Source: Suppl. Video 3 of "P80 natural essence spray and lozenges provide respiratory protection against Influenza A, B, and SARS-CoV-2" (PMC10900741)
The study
The authors grow primary normal human bronchial epithelial cells at an air-liquid interface into differentiated, pseudostratified human airway epithelium (HAE), and test P80 as a spray or dissolved lozenge applied before infection with SARS-CoV-2 or influenza viruses.

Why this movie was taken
It belongs to the preliminary tests of how the spray itself affects cultures, before the infection experiments. A culture was sprayed with 1% P80 and imaged live on an Operetta CLS system. Orange: fluorescently labelled beads, whose movement is used to assess mucociliary clearance. Blue: Hoechst, marking nuclei. Grey: brightfield, showing the cells. Single merged panel, 61 frames; no clock or scale bar is visible in the supplied frames, and frame interval and magnification are not stated. Unsure: the file has no specific caption; file order and the absence of track overlays in the supplied frames suggest Video 3, but it could be the matching D-PBS-sprayed control (Video 1).

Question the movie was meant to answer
Do the beads move over the culture, and if so how and where, after this treatment?

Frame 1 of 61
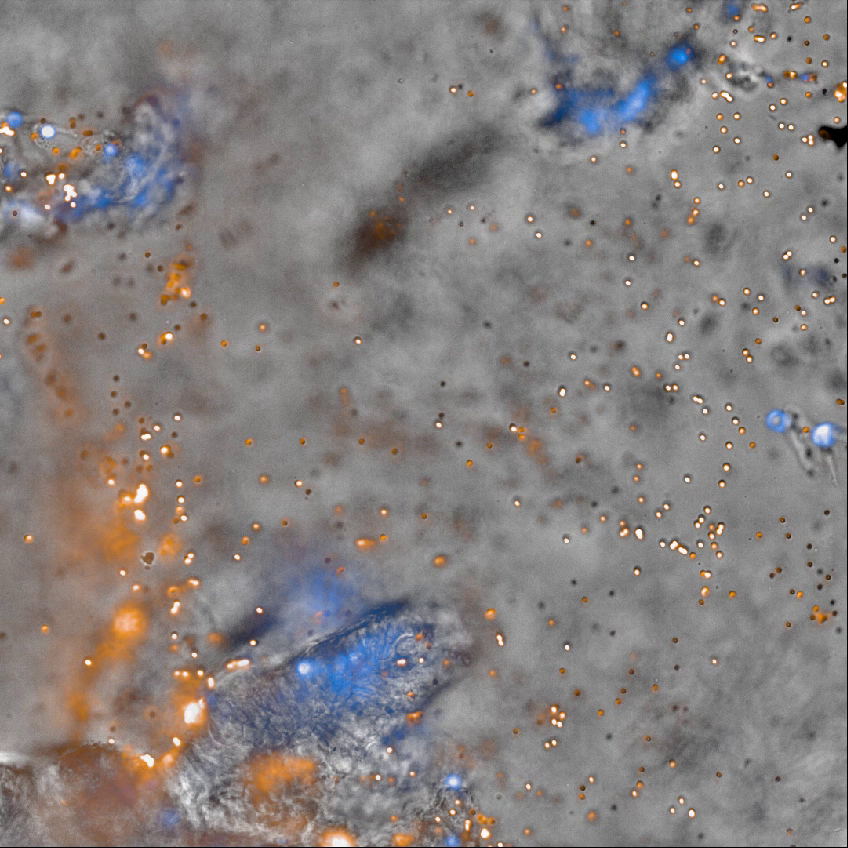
A differentiated human bronchial epithelium normally clears its own surface: basal cells renew the layer, secretory cells release mucins, and multiciliated cells beat their cilia in dynein-driven strokes coordinated along the sheet. The cilia work in a thin periciliary liquid and push the overlying mucus, with whatever it has trapped, in one direction. The beads stand in for inhaled particles, so their paths will report whether ciliary force still reaches the surface fluid after the spray, probably 1% P80. Slowing could come from weaker beating, thicker mucus or beads sticking to cells, which bead motion alone cannot separate.

At the start, the surface carries mostly single, dispersed beads, with a denser, partly aggregated band running up to a folded mass. Tall, narrow cells stand side by side beneath the mass's smooth outer border, so it is probably folded epithelium with its apical side facing the fluid. Beads are sharp and blurred in the same view, so they lie at several depths, perhaps within a fluid or mucus layer. Hoechst marks nuclei in a few raised clumps rather than an even carpet; the main cell layer may simply be out of focus. Two isolated nucleated cells with tapering tails resemble detached columnar cells. Individual cilia are not resolved, and one frame cannot show whether transport is active.

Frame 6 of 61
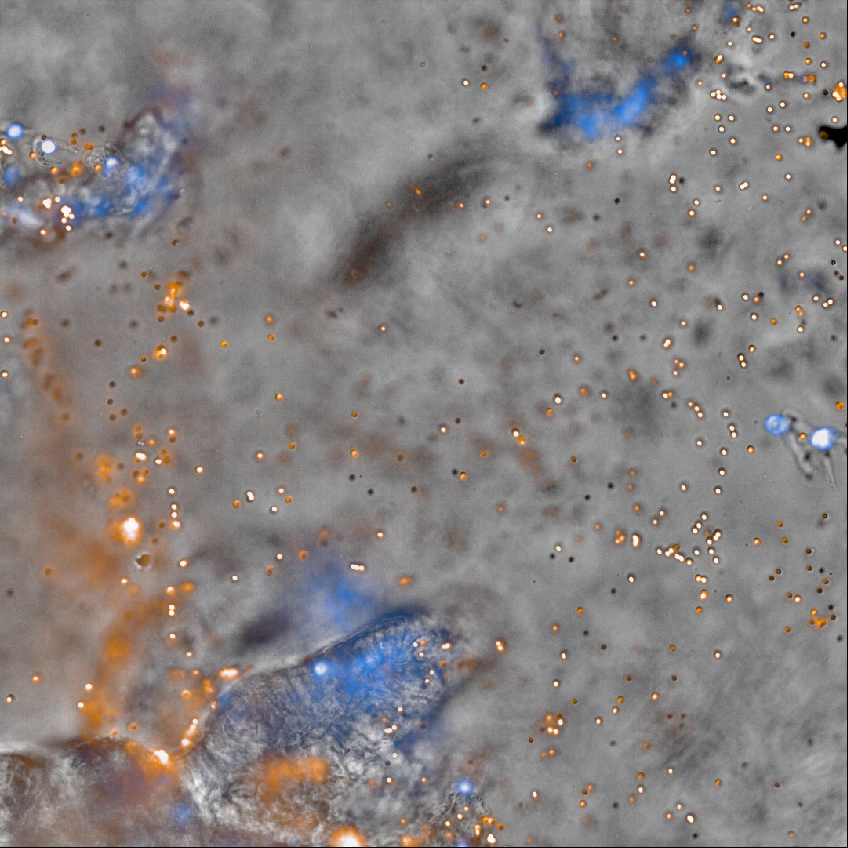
Surface fluid is moving, but not as one coherent sheet. A small group of beads appears beside the folded mass and streams away from it through the following frames, slowing as it goes. Meanwhile a bead doublet nearby creeps toward the mass, and the aggregated band slides the same way. These opposing paths rule out simple stage drift and suggest layers or local currents at different depths. Cilia probably supply some of the force, since cultured airway epithelia often drive swirling as well as straight transport (PMC5799192), but settling fluid or convection after spraying could contribute.

The dispersed beads around the two tailed cells shift only slightly and keep their spacing, as if held in mucus or attached to a slowly moving surface, while many beads in the open area between change arrangement. The folded mass and the raft beside its base turn together as one body, by roughly a third of a degree per frame, which favours a loosened piece of folded epithelium over a fixed part of the sheet. The clump beyond the band slides on a different course with its own nuclei, so it is probably a separate raft.

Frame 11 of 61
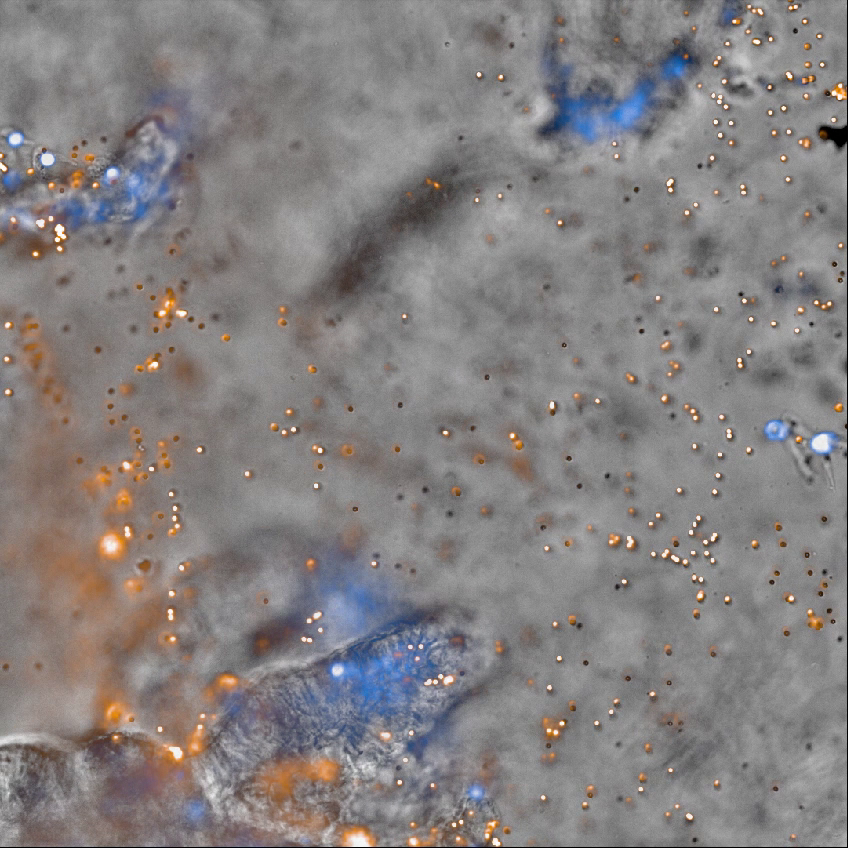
The opposing streams beside the folded mass now read as parts of one swirl. The bead doublet curves in toward the mass, then turns along its edge, tumbling as it goes, while a second small bead group overtakes it on a converging path. Farther out, the group released earlier keeps moving away and slowing, and beads beyond it head the opposite way to those near the edge. A turning flow explains this opposing motion better than the separate layers I suggested, although depth still contributes and no bead goes all the way round.

A swirl like this could arise where cilia drive fluid past an obstacle, or where cilia on the mass beat; neither is resolved. The whole mass, nucleus included, moves opposite to the nearby edge stream, so it is not simply carried by that stream. Elsewhere, beads across the open middle drift together away from the aggregated band, whereas those around the tailed cells barely move and a short bead chain keeps its shape, probably held in mucus. Transport is therefore active but local, and recirculation need not clear particles.

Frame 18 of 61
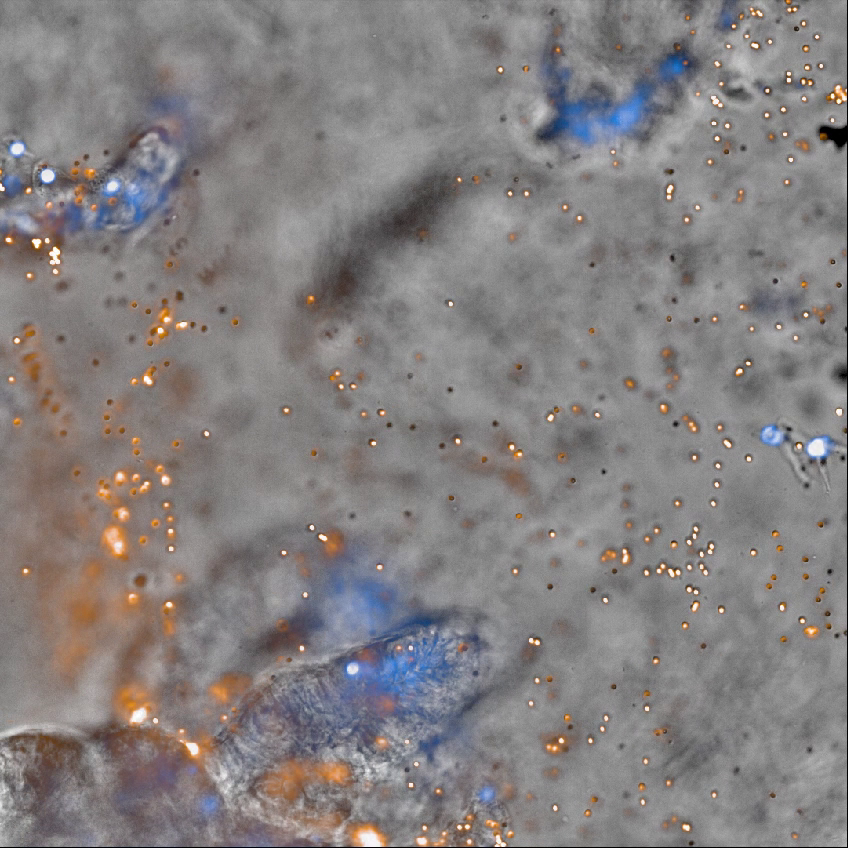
Flow beside the folded mass now sorts its beads by path: fluid carries some away and pulls others along the surface. The two neighbouring bead pairs part. One sweeps along the mass edge to its junction with the next raft, then blurs and disperses, while the other curves outward, followed by single beads on similar arcs. The swirl therefore has an exit.

A bead group over the mass travels toward its base and defocuses, while the mass itself, its sharp nucleus and surrounding tissue together, advances toward its tip. Fluid over the mass therefore slides past its cells in the opposite direction. That is what beating cilia on exposed epithelium would do, since pushing fluid backward would also push a loose piece of tissue forward, but the cilia are not resolved and an outside current could move the mass.

Farther out, beads in the open middle keep drifting away from the band in nearly unchanged groups, as expected if one mucus layer carries them. This drift fades toward the tailed cells, which barely move, so transport remains regional.

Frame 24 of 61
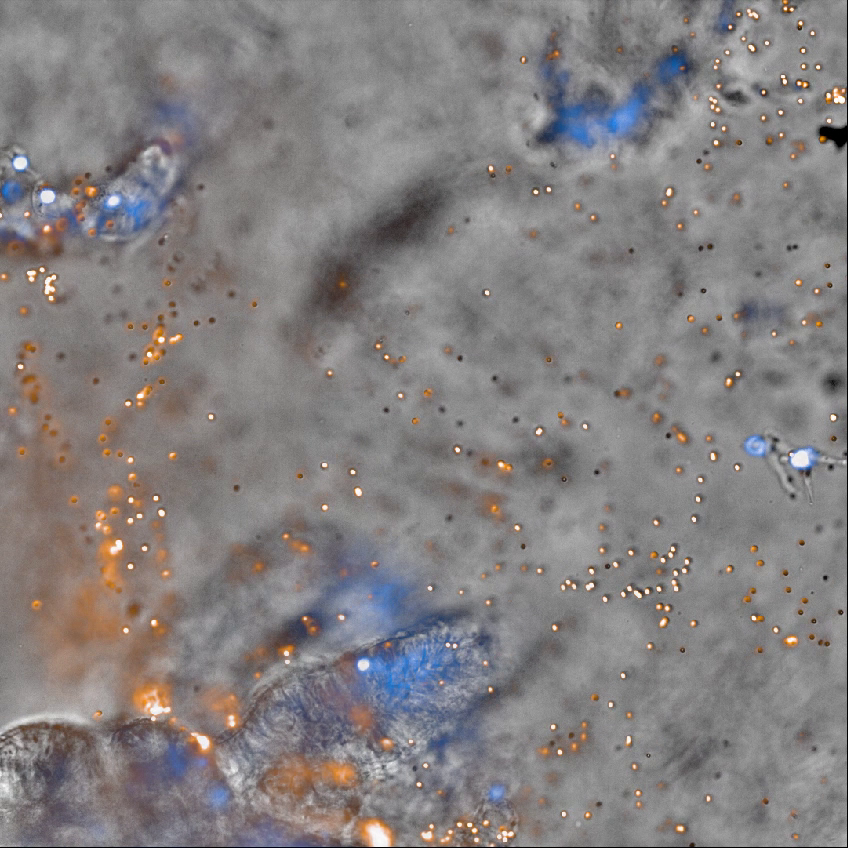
Fluid on the far side of the field, which had hardly moved, now begins to surge toward the tip of the folded mass. Beads there go from a small fraction of a nuclear diameter per frame to about a third of one, the fastest nearest the tip, and the two tailed cells start moving the same way more slowly. Their earlier near-immobility was therefore not firm attachment; they probably sit in a thicker layer that this flow drags along. The beads of the open middle hold their pace and the aggregated band speeds up only modestly, so the surge is regional and not a shift of the whole culture. Its trigger is not visible; stronger ciliary drive, a yielding mucus layer or an outside current could each start it.

Beside the mass the doublet that left the edge keeps travelling into the open middle, followed by two single beads that slow with distance, as expected when flow driven near the mass spreads into slower fluid. Behind them, fresh beads run along the mass edge toward its base, where a short string of beads arrives and then barely moves, probably caught in mucus at the junction with the next raft.

The band slides toward the mass, and the clump beyond it moves the same way with its nuclei. These directions fit a large swirl, perhaps cilia-driven, though no bead completes a circuit. Transport partly stirs and collects particles rather than clearing them in one direction.

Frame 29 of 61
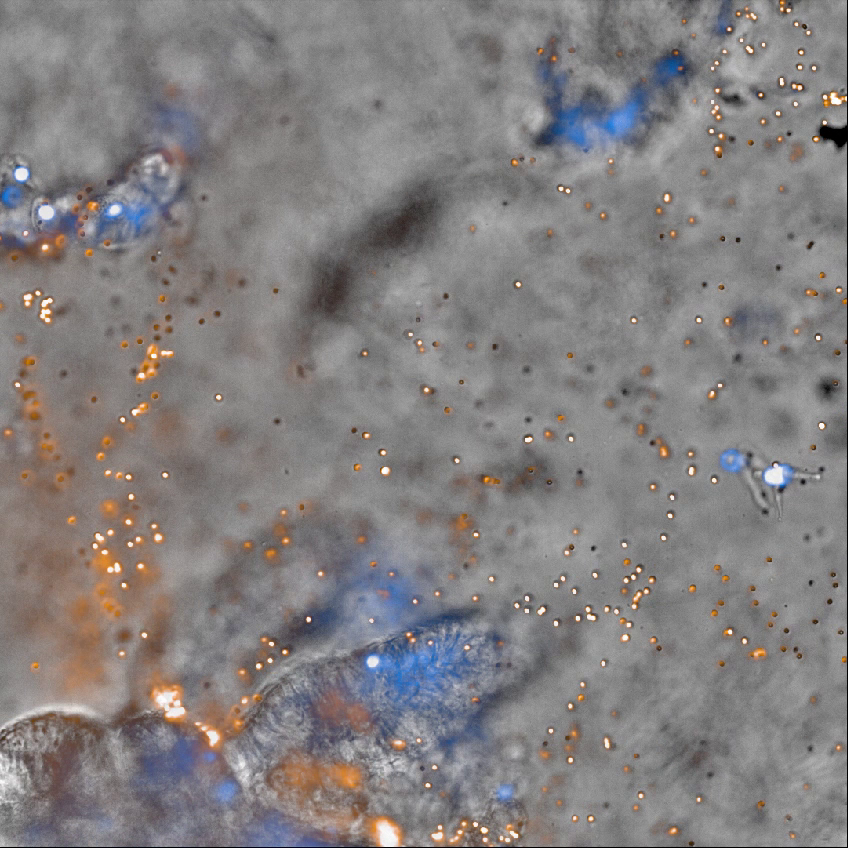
The far-side surge is still building. Beads beyond the tip of the folded mass keep gaining speed, reaching nearly half a nuclear diameter per frame, and the tailed cells follow at about half to two-thirds of that speed. The string of bright beads lengthens as its leading beads pull ahead, so my "one mucus layer" needs softening: this is a shearing fluid or soft gel, not a rigid sheet. Flow is fastest near the mass, which suggests that the drive sits there, but the mass itself advances at an unchanged pace, so a steady push from its surface does not by itself explain why the surge grows.

The broad recirculation is clearer. Beads head away from the band across the upper middle and return toward the mass lower down, while those between hardly move, as near a swirl's centre, though no bead yet completes a circuit.

At the base of the mass, two streams converge. Fresh beads arrive along its edge as the aggregated band slides in from the other side, and its bright bead clump edges closer to the junction without dispersing. Mucus probably holds it there. Cilia on the mass would explain the speed gradient, but none is resolved; transport continues, while this pocket collects particles.

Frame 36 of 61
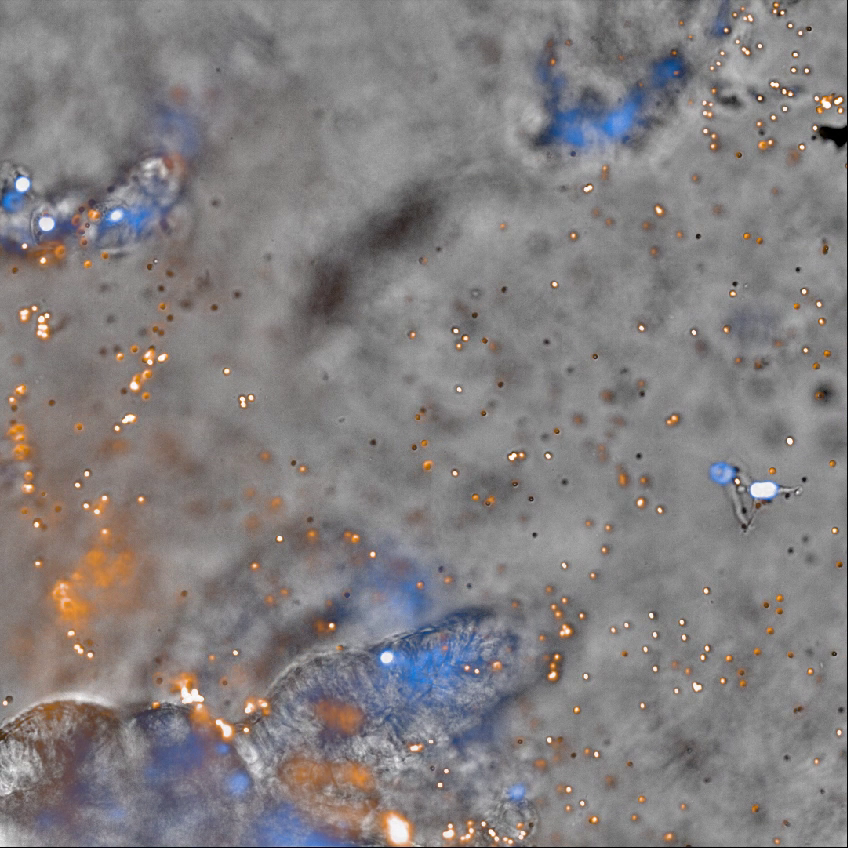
The far-side surge peaks and then stops almost at once. Around frames 30–32 beads there travel close to a nuclear diameter per frame toward the mass, with the tailed cells moving about half as fast. By frame 34 the beads and both cells are nearly still together. Swirling beads between the band and the mass keep their pace, so neither the culture nor the stage has halted. The leading beads reach the tip of the mass just before the stop and gather around it, so a mucus sheet may have snagged on the epithelium, although a depth change or a lapse in an outside current could also end the flow. The two tailed cells turn as they drift, and their thin ends come to meet at one point where a bead sits.

The folded mass continues toward its tip as one piece: its sharp nucleus, the deeper Hoechst-labelled cells, the basal cleft and the bead clump there shift about equally. The clump is therefore probably stuck to the tissue rather than drawn in by flow. Beads still run along the mass edge the opposite way, and new arrivals bunch at its base. Such opposed motion could be a loose piece of epithelium pushed forward by its own beating cilia, though outside currents could also move it.

The aggregated band stretches and tilts: its lower beads slide toward the rafts and blur as they change depth, while its upper part moves less, as in sheared mucus.

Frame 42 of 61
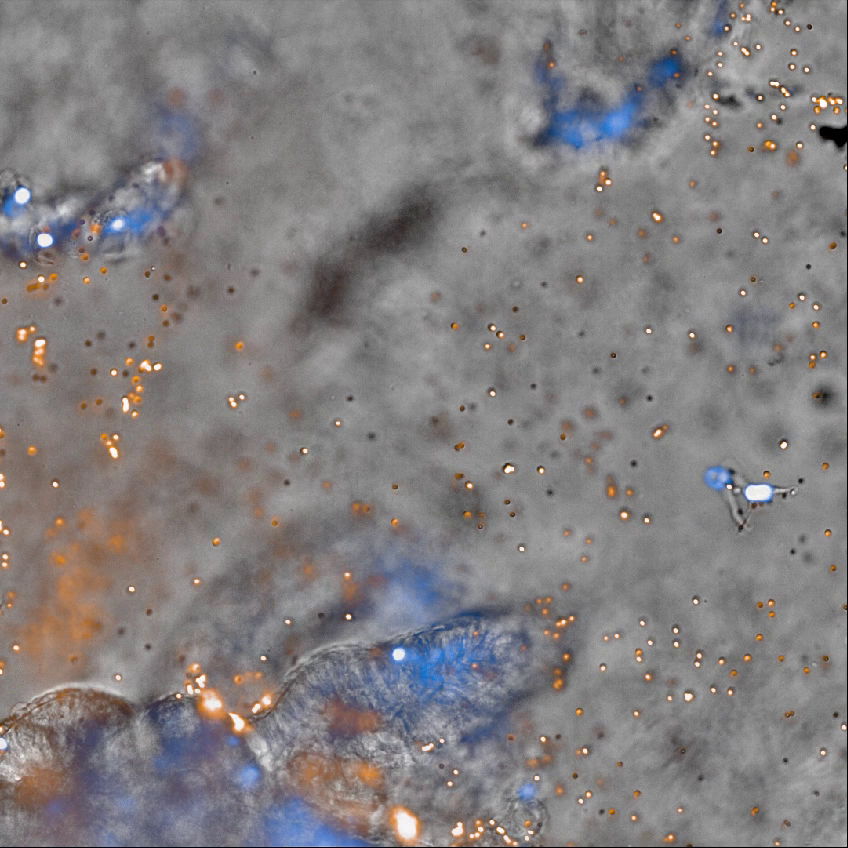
The surface fluid beside the folded mass still circulates while packing beads into the cleft at its base. The mass advances toward its tip, and the lower beads in the cleft keep pace with its nucleus. The upper cluster moves farther, closing on them and becoming more compact, so my view that the whole clump simply rides the raft was incomplete. Mucus probably binds these beads as more continue to arrive along the edge.

Not every bead is trapped. One beside the mass rises into the open middle, slowing as it goes. Some beads there drift away from the band, turn back in the middle of the field and return toward the mass, tracing most of a swirl without any bead completing it. They turn well short of the tailed cells, which, like the beads around them, have hardly moved since the far-side surge stopped. The swirl is therefore confined to the fluid near the mass, and the two flows can run independently. Beads that reached the tip during the surge remain gathered there.

On the far side of the swirl, the band's lower beads descend toward the neighbouring raft and lose focus, leaving a diffuse patch, probably through depth change. Ciliary drive remains likely but unseen, and this persistent transport still mixes and collects rather than clearing uniformly.

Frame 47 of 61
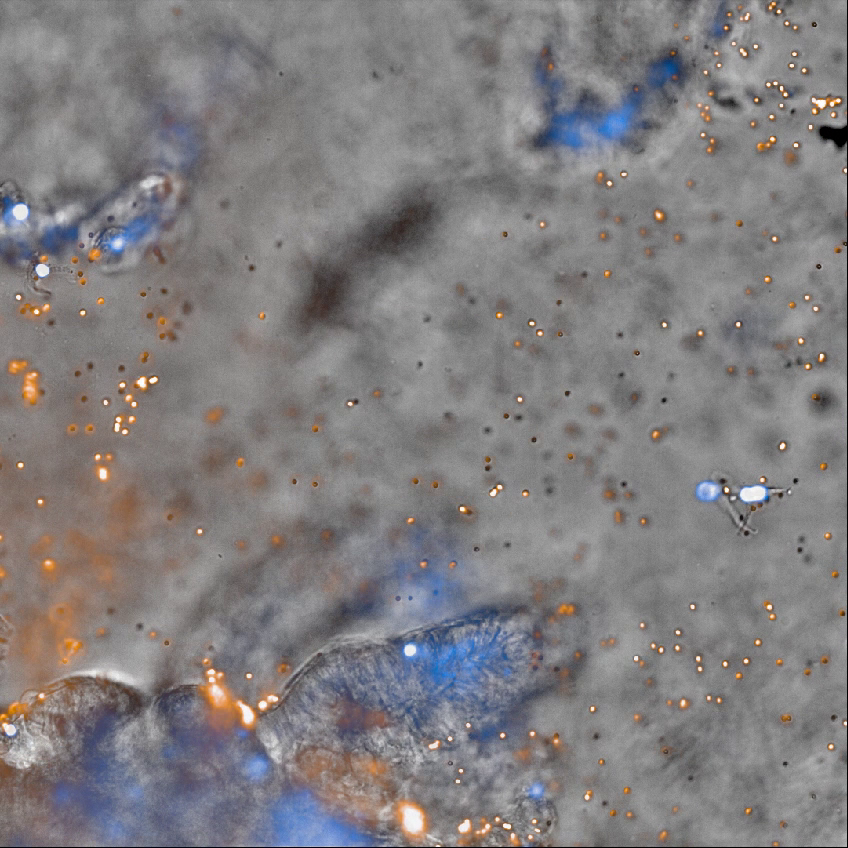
A nucleated cell is separating from the clump beyond the aggregated band. Its nucleus sits within the clump's lower edge at first, then outpaces the clump's other two nuclei, which move the same way, and enters open fluid with its curved body and a thin process exposed. It was probably loosely held and pulled free by shear, although it may already have been lying against the raft. This supports the idea that the tailed cells are shed epithelium, but does not show that the spray caused the shedding.

The band's diffuse patch settles toward the neighbouring raft and partly resolves into single beads, supporting a depth change rather than bead loss. Beads also gather along that raft's surface, making a second collection site.

The swirl persists near the mass: a bead leaving the rafts slows steadily as it enters the open middle, as expected with drive near the rafts. On the far side the fluid stays almost still. There the tailed pair begins to turn, its leading nucleus swinging toward the mass while the other hardly shifts. Because nearby beads do not follow, the force acts on the cells themselves or at another depth. The cleft cluster mostly rides with the advancing mass, so packing there has slowed.

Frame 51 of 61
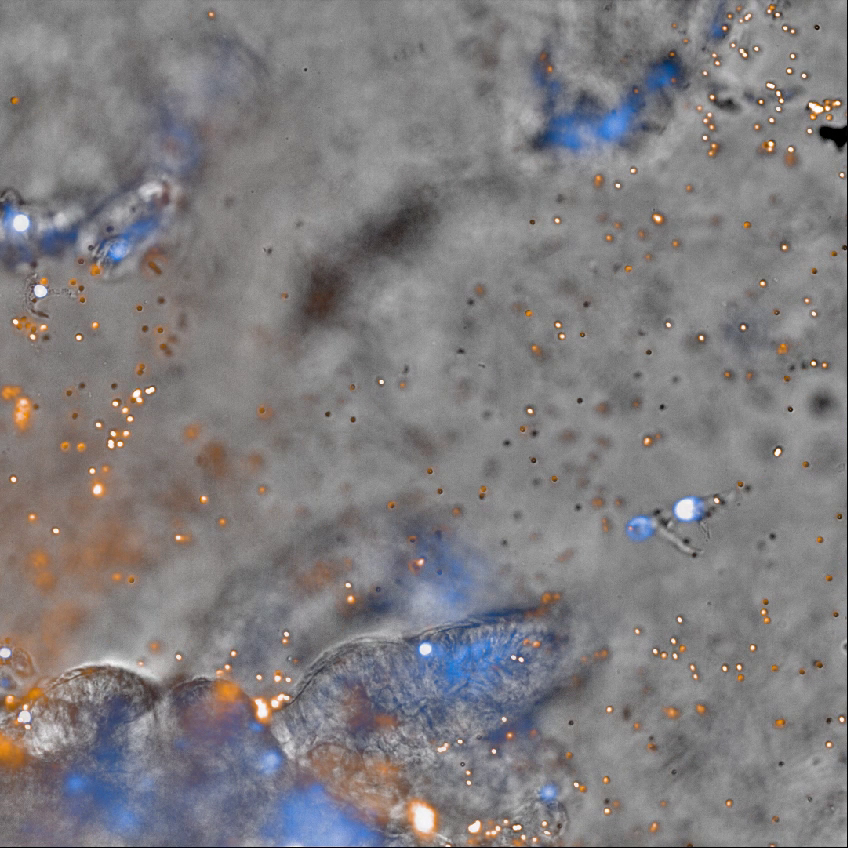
The two tailed cells have broken away from the nearly stalled fluid around them. They creep at first, then speed up several-fold toward the folded mass, rotating as a pair with nuclei leading and tails trailing, while beads beside them shift much less. The shared mucus layer I proposed therefore no longer holds them. Detached ciliated cells can swim by their own beating, so self-propulsion is a real possibility. Release from a mucus tether, or entry into a faster stream at another depth, could also explain the acceleration, and cilia remain unresolved. Their thin ends cross at one point until frame 50 and lie apart by 51, yet the nuclei keep their spacing, so that contact was not the only thing keeping them together.

The cell leaving the clump beyond the band behaves differently: it keeps pace with nearby beads, as expected of passive carriage. Another loose nucleated cell comes into view near the second raft.

In the cleft, the lower bead cluster rides with the advancing mass, while the upper one lags and blurs, so the collection is not fully bound. Single beads still gather above it, and upper-middle beads keep drifting outward.

